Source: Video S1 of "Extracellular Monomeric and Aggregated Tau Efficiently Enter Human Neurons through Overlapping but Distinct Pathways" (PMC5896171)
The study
The authors add purified recombinant tau protein, monomeric or aggregated, to the medium of cerebral cortex neurons derived from human induced pluripotent stem cells. They test whether, and by what routes, extracellular tau gets into the cells.

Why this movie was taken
It is the live-imaging part of the basic description of monomeric tau. Neurons, 75 days after induction, were given monomeric tau P301S (a dementia-linked variant) conjugated to pHrodo Red at 2.5, 15 or 25 nM. Grey is bright field; red is pHrodo, a dye that is brighter at lower pH, so it reports labelled tau in acidic surroundings. An opening title card names the 2.5 nM condition; the other concentrations probably follow one after another, each with its own card, but this order is not confirmed. Confocal Opera Phenix, 40x; images every 10 min over 0-4 h, played at 2880x. Title cards are not data. No clock or scale bar is seen in the frames checked.

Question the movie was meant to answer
Does red signal change after tau is added, when and where, and does this differ between concentrations?

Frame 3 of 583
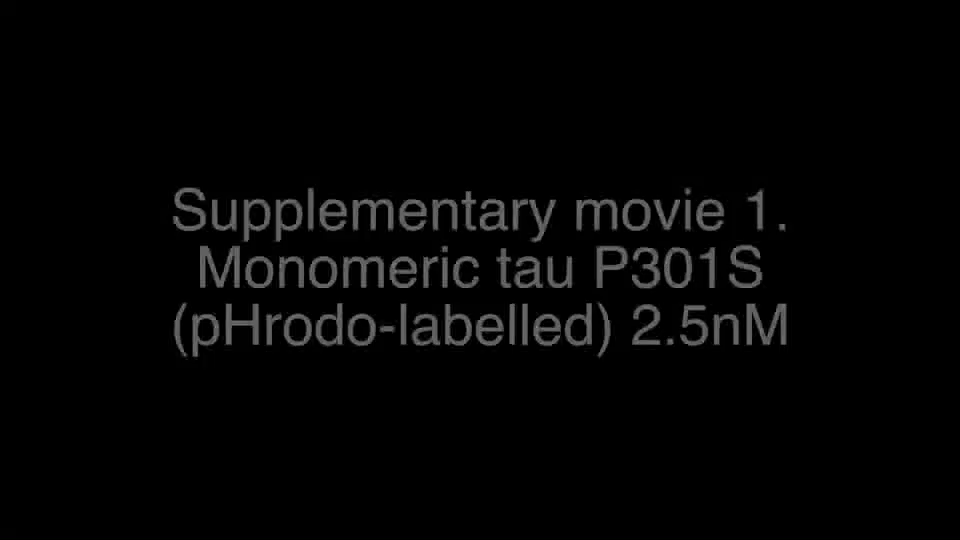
The system is a culture of human cortical neurons, grown from induced pluripotent stem cells for 75 days, with cell bodies and a mesh of axons and dendrites bathed in medium. Tau normally works inside such neurons, binding microtubules, chiefly in axons, but other work shows that neurons also release some of it, so a neuron can meet tau from outside. Neurons constantly pinch off plasma membrane as endocytic vesicles; proton pumps (V-ATPases) then acidify these, from about pH 6 in early endosomes to below 5 in lysosomes.

The experiment exploits that gradient. Monomeric P301S tau carries pHrodo, which is dim in neutral medium and brightens in acid, so new puncta within cells would suggest that tau has been taken up and delivered to acidic compartments. Tau bound to the surface, or escaped into the near-neutral cytosol, would be largely missed. Comparing doses could hint at whether uptake scales with supply or saturates, as a limited receptor would predict, though brightness also depends on pH and degradation.

This frame shows only the card for the lowest dose, 2.5 nM. No neurons are visible yet, so their health, their baseline pHrodo signal and any uptake remain unknown.

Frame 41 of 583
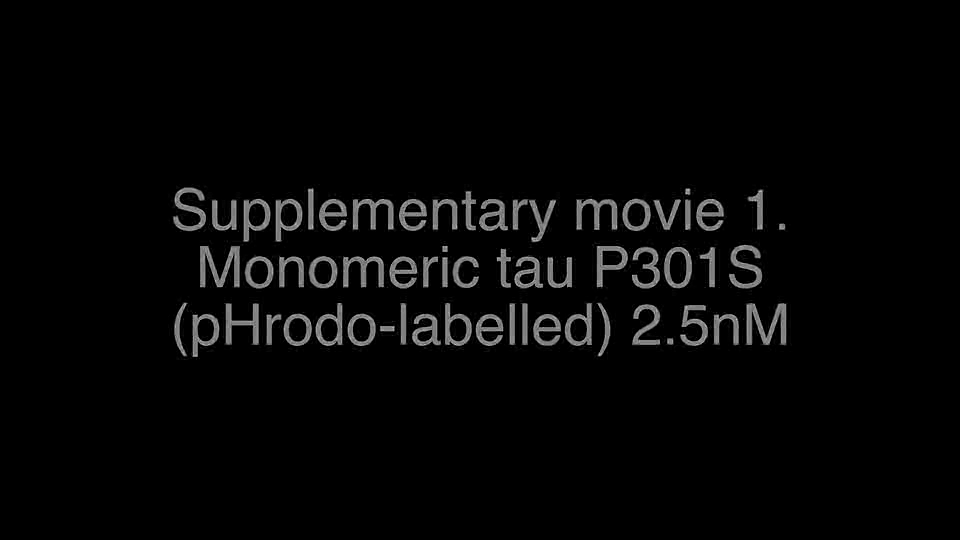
The neurons have still not come into view: the 2.5 nM title card is only fading out, so this interval says nothing about tau uptake, and no time in the culture's 0-4 h window can be read from it.

When the cells appear, their first image will matter most, because it sets the baseline. Neurons of this age often contain autofluorescent lysosomal material, and any pHrodo-like signal already present then could be that, or tau taken up before imaging began. Only puncta that appear or brighten afterwards would point to tau newly reaching acidic compartments. At 2.5 nM tau is scarce, so a weak or slow signal would be unsurprising, and its absence would not rule out uptake.

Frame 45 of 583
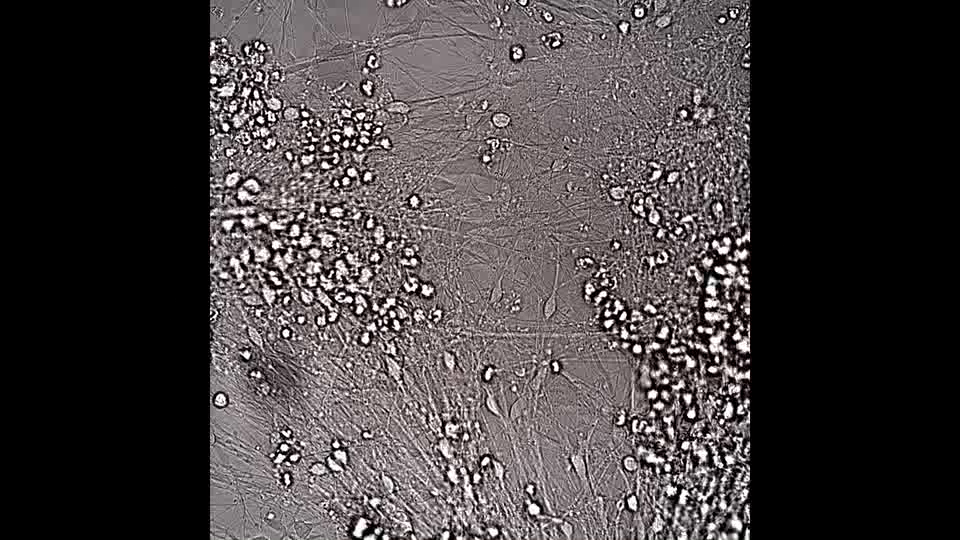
The neurons come into view, and they have built a dense, connected network. Many cell bodies have gathered into crowded clumps, and bundled neurites fan out from them and cross the sparser ground between, where single spindle-shaped cells lie flat among fine processes. Ageing cortical cultures commonly clump this way, as neurites adhere and pull somata together. Some of the isolated, round, highly refractile bodies may be dying cells, and a few flat ones could be progenitors or glia; bright field alone cannot settle either point.

A weak tint lies over cells and cell-free gaps alike and is strongest mid-field, so it is probably background from medium, plate or display rather than uptake. Beyond one barely visible spot among the lower neurites, no pHrodo signal stands out in somata or neurites. At this display setting, then, autofluorescent lysosomes add little, and little labelled tau has visibly reached acidic compartments. Tau may already be in the medium, on membranes or in early vesicles, where the dye stays dim. The network also offers a large membrane area for endocytosis, though the thick clumps may hide weak puncta outside the focal plane.

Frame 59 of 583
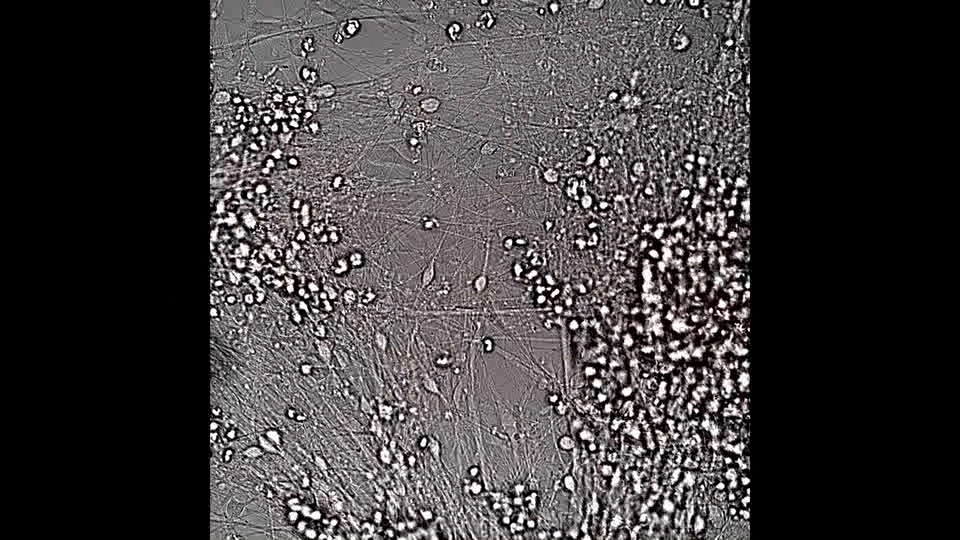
The cells have not yet visibly loaded acidic compartments: over these first 20 minutes or so, by playback speed, the main pHrodo change is that the even background tint of the first image fades by about half over the cell-free gaps. The thickest clump keeps its level, so it now stands out faintly from its surroundings. That could be the first labelled tau in acid, where stacked somata pool signal from many endosomes and lysosomes, or simply background that fades less there; it does not resolve into puncta. Thinly spread cells, where vesicles should be easiest to see, show almost none. At 2.5 nM, tau may be too scarce, or not yet acidified enough, to register.

The network, meanwhile, slides across the field almost as a unit, fast at first and then more slowly, its clumps and single cells keeping nearly the same spacing; a stage or plate settling is the likeliest cause. This brings more of the thick clump into view, so its larger area is not growth. Within the shift, a neurite cable tightens from a lone soma toward the clump, then thins again, while a strand along the clump's edge thickens, consistent with neurites under tension. A small group of round bodies appears among the lower neurites faster than neurons usually crawl, so they are probably loosely attached cells carried or pulled in.

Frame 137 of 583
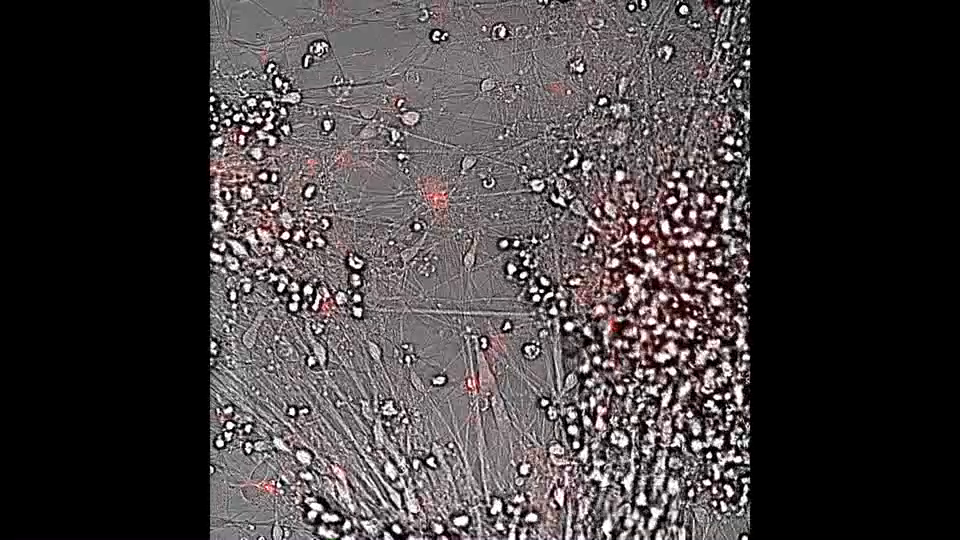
The cells are now building up labelled tau in acidic compartments, even at 2.5 nM, so my worry that this dose might be too scarce to register was wrong. The pHrodo signal rises gradually from a faint haze, in both clumps and in scattered patches between them, with no plateau yet. That fits continuing endocytosis, with cargo accumulating as endosomes mature into lysosomes. Autofluorescence alone would not readily explain a rise from a nearly blank start, although no untreated culture is shown.

Uptake looks uneven. The brightest isolated patches are granular and belong to flat areas beneath the neurites, while several spindle-shaped cells nearby stay dark. One patch between the clumps grows more compact as it brightens and shifts, perhaps because lysosomes gather near a nucleus or the cell itself moves. These could be flat progenitors or glia rather than neurons; no marker settles it. The lower neurites also draw into thicker bundles, consistent with adhesion and tension.

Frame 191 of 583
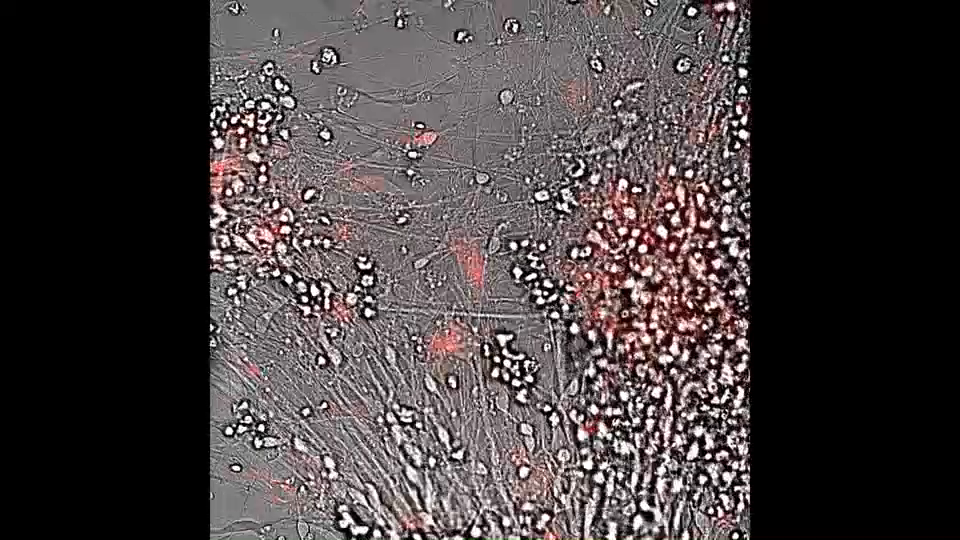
The cells keep delivering labelled tau to acidic compartments, still without a clear plateau: pHrodo spreads through more of both clumps, and the flat patches between them broaden. Continued endocytosis, with cargo building up in late endosomes and lysosomes, would explain this slow rise.

The brightest flat patches now behave like motile cells. One glides toward the horizontal neurite cable and comes to rest beside a dark, spindle-shaped neighbour. Below the cable the signal moves the opposite way: it leaves a spindle-shaped soma and a neurite bundle, shows for about half an hour as two separate patches, and then joins into one broad area. Two crawling cells meeting, or one cell gathering two groups of vesicles, would look alike. The cable and nearby somata move far less, so drift cannot explain this. I now favour cell crawling over lysosomes simply gathering near a nucleus, and progenitors or glia look likelier than neurons; brightness here is therefore not proof of neuronal uptake.

Beside the lower patches, a cluster of round bodies appears abruptly, between one image and the next, and then stays, probably loose cells settling from the medium rather than dividing. Its dark rims remain largely free of pHrodo, perhaps because its cells are recent arrivals, unhealthy or out of focus; the bodies themselves are too bright in bright field to show any.

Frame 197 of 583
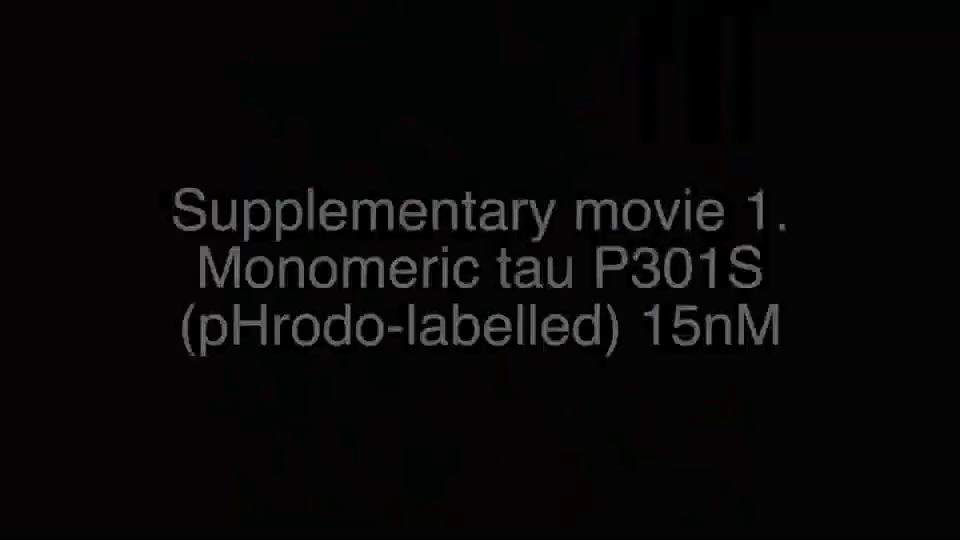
The 2.5 nM culture leaves view with labelled tau held in acidic compartments of both clumps and of the flat cells between them. Nothing changes over its last few frames, but at the stated playback speed these probably repeat a single 10-minute image, so they do not show that uptake has levelled off. The whole sequence lasted about as long as 4 h should at that speed, so even scarce monomer produced a visible pHrodo rise within hours, with no plateau established.

The card now names 15 nM, supporting the expected order of doses, though no cells are visible yet. With six times more tau, fluid-phase endocytosis should load endosomes roughly in proportion, whereas a receptor already near saturation would add much less. An earlier, steeper rise from a dark baseline would support dose-dependent uptake. The fair comparison is between similar regions, because thick clumps pool signal and the motile flat cells may not be neurons.

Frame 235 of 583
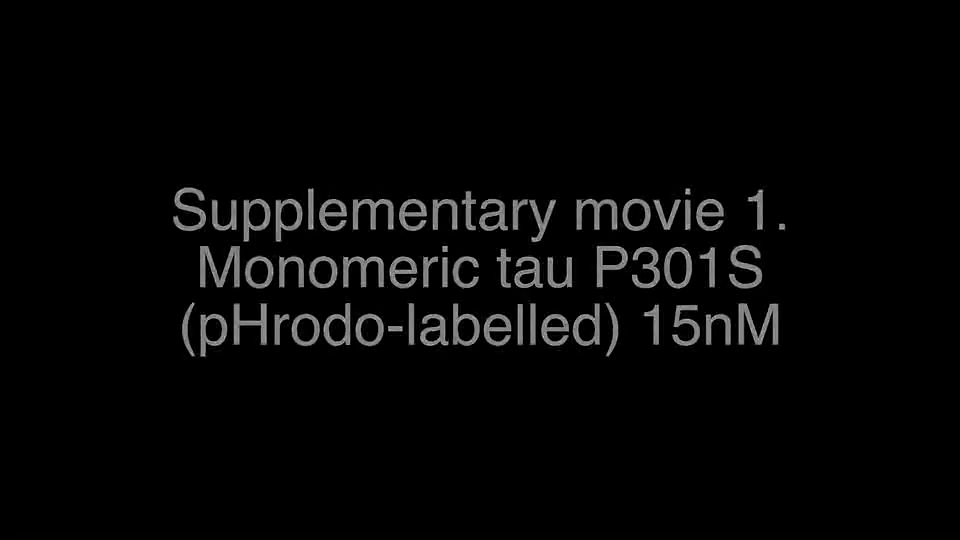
The 15 nM neurons are still out of view: only their title card has brightened and begun to fade, so this interval adds nothing about tau uptake, and the dose comparison stays open.

When the cells appear, their first image will need care. Endocytosis and early acidification take only minutes, so at this dose labelled tau could already be in acidic vesicles if any time passed between adding it and imaging. A brighter start could therefore mean faster loading, but also a longer delay or more autofluorescence in that field; the subsequent rise will be more telling than the starting level. In other work, tau binds cell-surface heparan sulphate proteoglycans and the receptor LRP1, so binding sites could begin to fill as the dose increases. This movie cannot identify those routes, but a rise much less than sixfold would at least be compatible with saturation, provided the display scaling is the same.

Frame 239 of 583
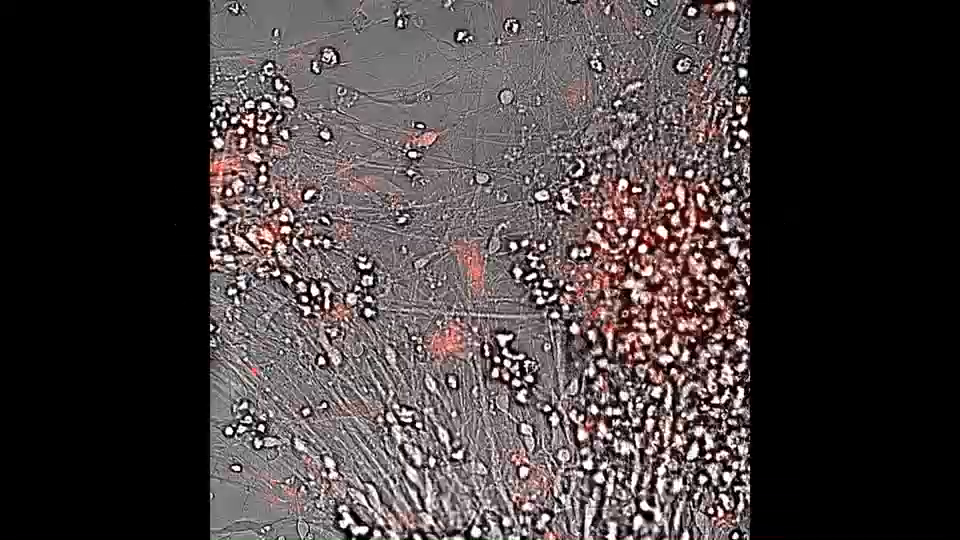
The cells in view already hold labelled tau in acidic compartments, but they are probably not a new 15 nM culture at its start. They closely match the 2.5 nM network as I described it near its end: one flat, pHrodo-bright cell lies beside a dark spindle-shaped neighbour above the same kind of horizontal neurite cable, another lies below it, and a cluster of round, pHrodo-poor bodies sits next to the lower one. Independent cultures would hardly reproduce that arrangement, so this is probably a carry-over from editing; the same field being shown again cannot yet be excluded.

The strong signal therefore should not be read as faster loading at the higher dose, nor as the 15 nM baseline. It does show how unevenly tau collects: the upper part of the large clump is much brighter than its similarly crowded lower part, so cell thickness alone does not set the signal. Local uptake, acidification or cell type may differ. The next images must show whether a different field appears.

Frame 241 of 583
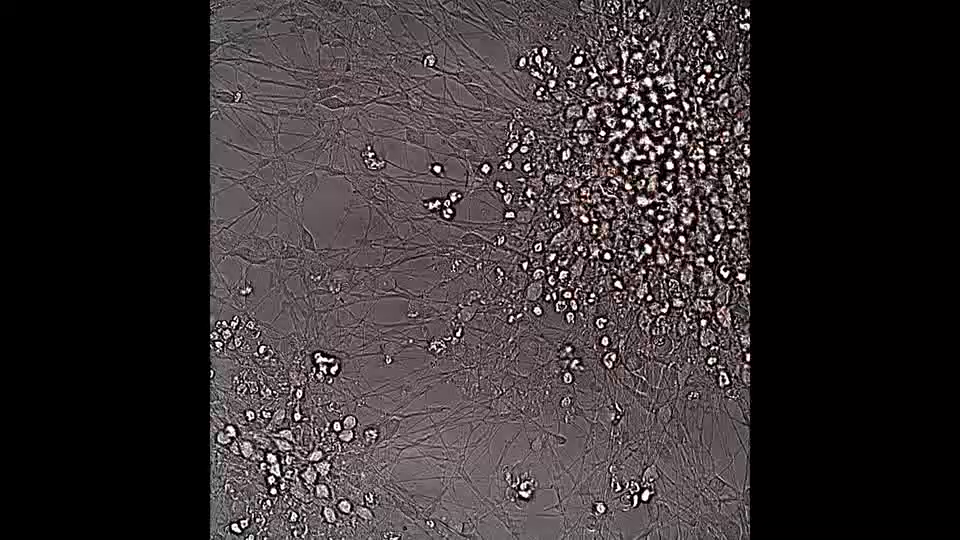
The 15 nM neurons now come into view, and so far they hold little labelled tau in acidic compartments. The clumps and neurites are arranged quite differently, so this is a separate field. That confirms that the loaded cells just before were left over from the 2.5 nM sequence, and the abrupt fall in pHrodo is a cut, not loss of tau from cells.

A few faint patches lie within the large clump, with weaker ones among the flat cells above the sparse network. These could be early endosomal tau or autofluorescent lysosomes. A weak, even tint also covers the cell-free gaps between neurites. pHrodo is dim but not wholly dark at neutral pH, so free tau in the medium could contribute, but the gaps are no brighter here than in the first 2.5 nM image despite six times more tau. Most of the tint is therefore probably background or display offset.

Thin neurites link the large clump to a looser group with distinct, ovoid somata. That sparse ground should show most clearly whether individual cells take up tau faster than at 2.5 nM.

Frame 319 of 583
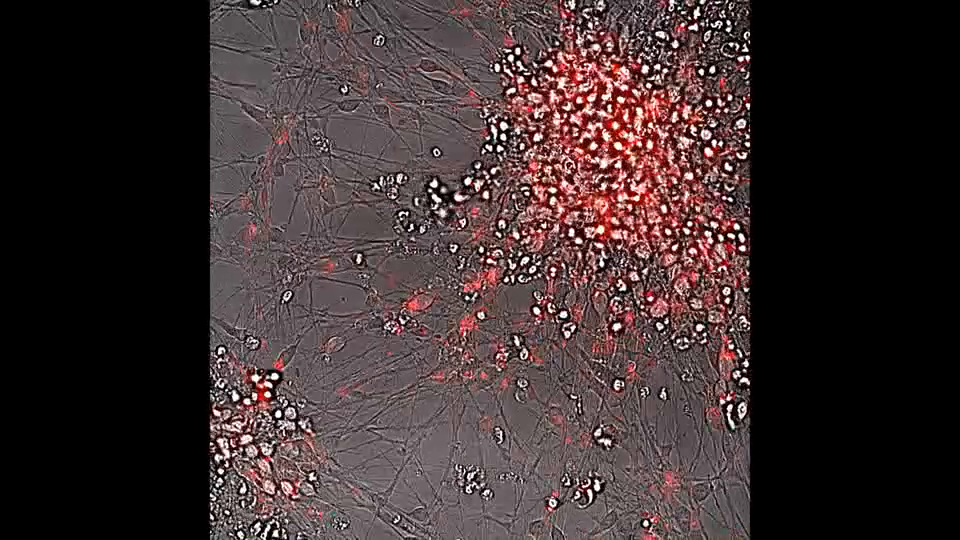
The cells are loading acidic compartments with labelled tau faster than at 2.5 nM. After a quiet 20-30 minutes, by playback speed, against about an hour at 2.5 nM, pHrodo rises first as faint patches in flat cells and the large clump, then strengthens throughout the clump without a clear plateau. By about 2 h the large clump has gained roughly five times as much signal as the 2.5 nM clump had at the same point. Continuing endocytosis with more tau per vesicle would explain this, though a thicker or healthier clump in a different field could account for part of it.

Several ovoid somata in the smaller clump now contain pHrodo, making neuronal uptake more likely than the motile flat cells alone could. Some spindle-shaped somata above remain dark, so loading is still uneven. The gaps between cells barely brighten, so the rise is cell-associated.

Round bodies arrive blurred beside the large clump, then come into focus with little pHrodo, supporting loose cells settling from the medium.

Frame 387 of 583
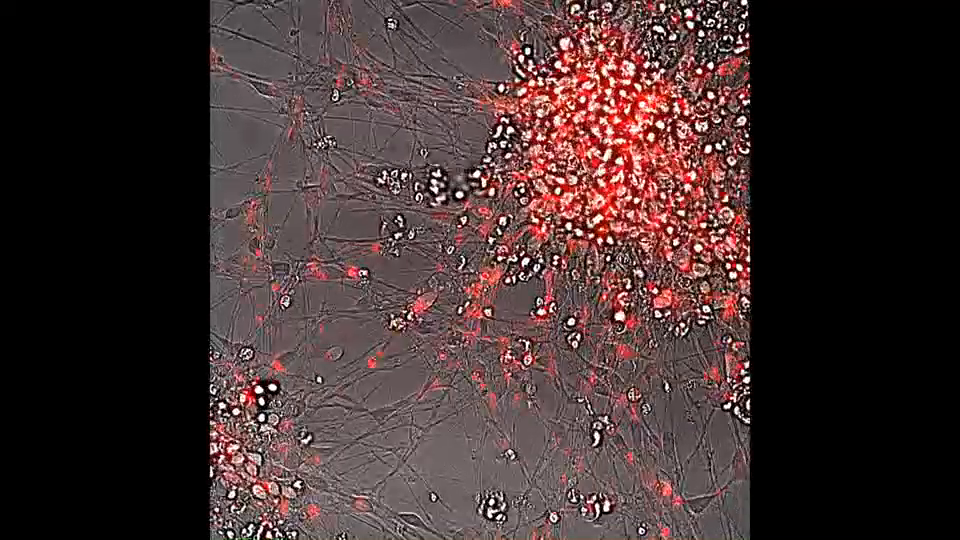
The cells keep moving labelled tau into acidic compartments as the 15 nM sequence reaches its expected 4 h end, but more slowly: in this second half pHrodo rises at about half its earlier rate. The large clump's bright core widens and nears display saturation, yet the smaller clump and sparse network, well inside the display range, slow down too. Degradation beginning to balance delivery, filling of binding sites, depletion of tau or dye bleaching could each do this. No plateau is established.

In the sparse network, more patches become compact and bright. One broad patch near the lower edge condenses into an oval, and another intensifies beside a round body among the neurites. Late endosomes and lysosomes commonly gather near the nucleus, but cell rounding or crawling could look the same. Several ovoid and spindle-shaped somata remain dim, and much of the smaller clump's signal now borders its ovoid somata, so my case for neuronal uptake there is weaker, although the overlay shows pHrodo poorly over bright somata.

The dark rims of the round bodies beside the large clump stay pHrodo-poor while neighbours load. Recent arrival alone therefore explains them less well; poor health or poor focus is likelier.

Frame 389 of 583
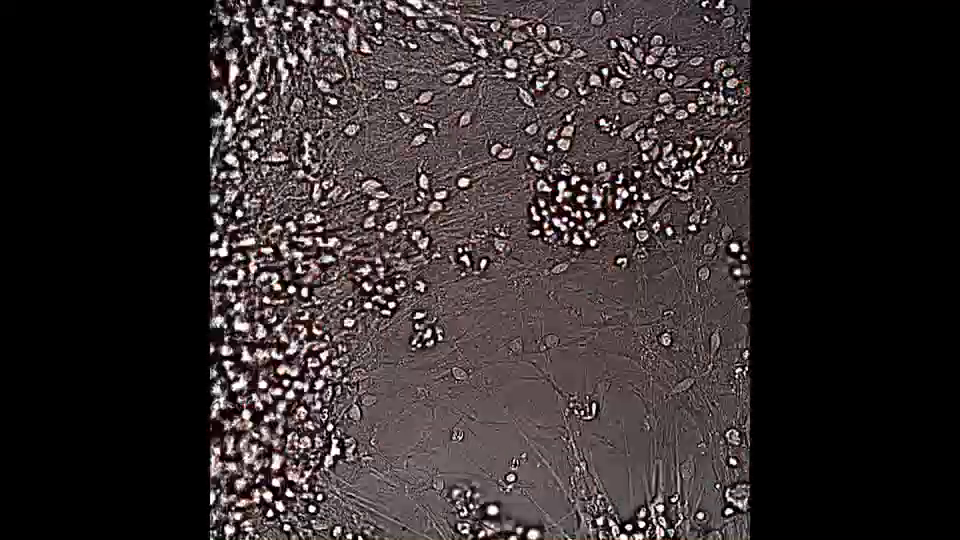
The neurons now in view hold almost no visible labelled tau in acidic compartments. Their new arrangement marks a cut to another field, so the loss of pHrodo is not tau being degraded or released. This is probably the start of the 25 nM culture, but no card has been seen between the sequences, so the dose is unconfirmed.

If it is 25 nM, even the highest dose starts nearly dark: the crowded clump shows only traces, with a small brighter spot among somata near the opposite edge. That argues against heavy loading before imaging or strong lysosomal autofluorescence here, so a later rise would be easier to attribute to uptake.

Many ovoid and spindle-shaped somata lie singly on a fine neurite mat, a better test of neuronal uptake than the clumps, though no marker confirms their identity. A compact cluster of highly refractile round bodies may be unhealthy or loosely attached; whether it too stays pHrodo-poor will be informative.

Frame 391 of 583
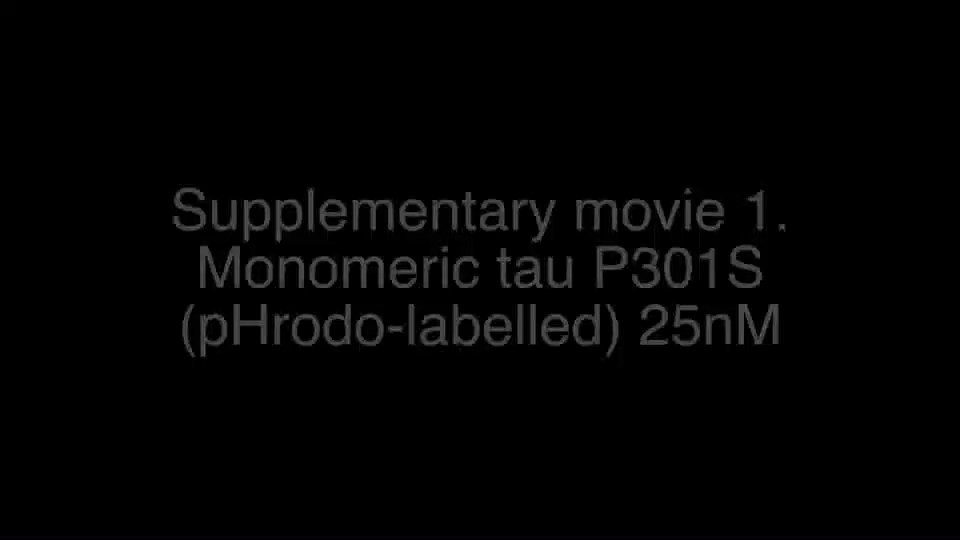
The neurons are out of view again, so this interval shows no tau uptake. The card now names 25 nM, completing the expected order of doses. It also changes my last reading: the nearly pHrodo-dark field flashed up before this card, so it was an isolated editing frame, not the start of a running sequence. It may be a preview of the 25 nM culture, but only the same arrangement of clump, single somata and round-cell cluster returning after the card would make it a usable baseline.

The step from 15 to 25 nM is less than twofold, so even unsaturated endocytosis should load acidic compartments only modestly faster, and differences in cell density or type between fields could mask that. A similar rise would therefore not prove that receptors are saturated; the tenfold contrast with 2.5 nM is the stronger test. The 15 nM culture left view without an established plateau.

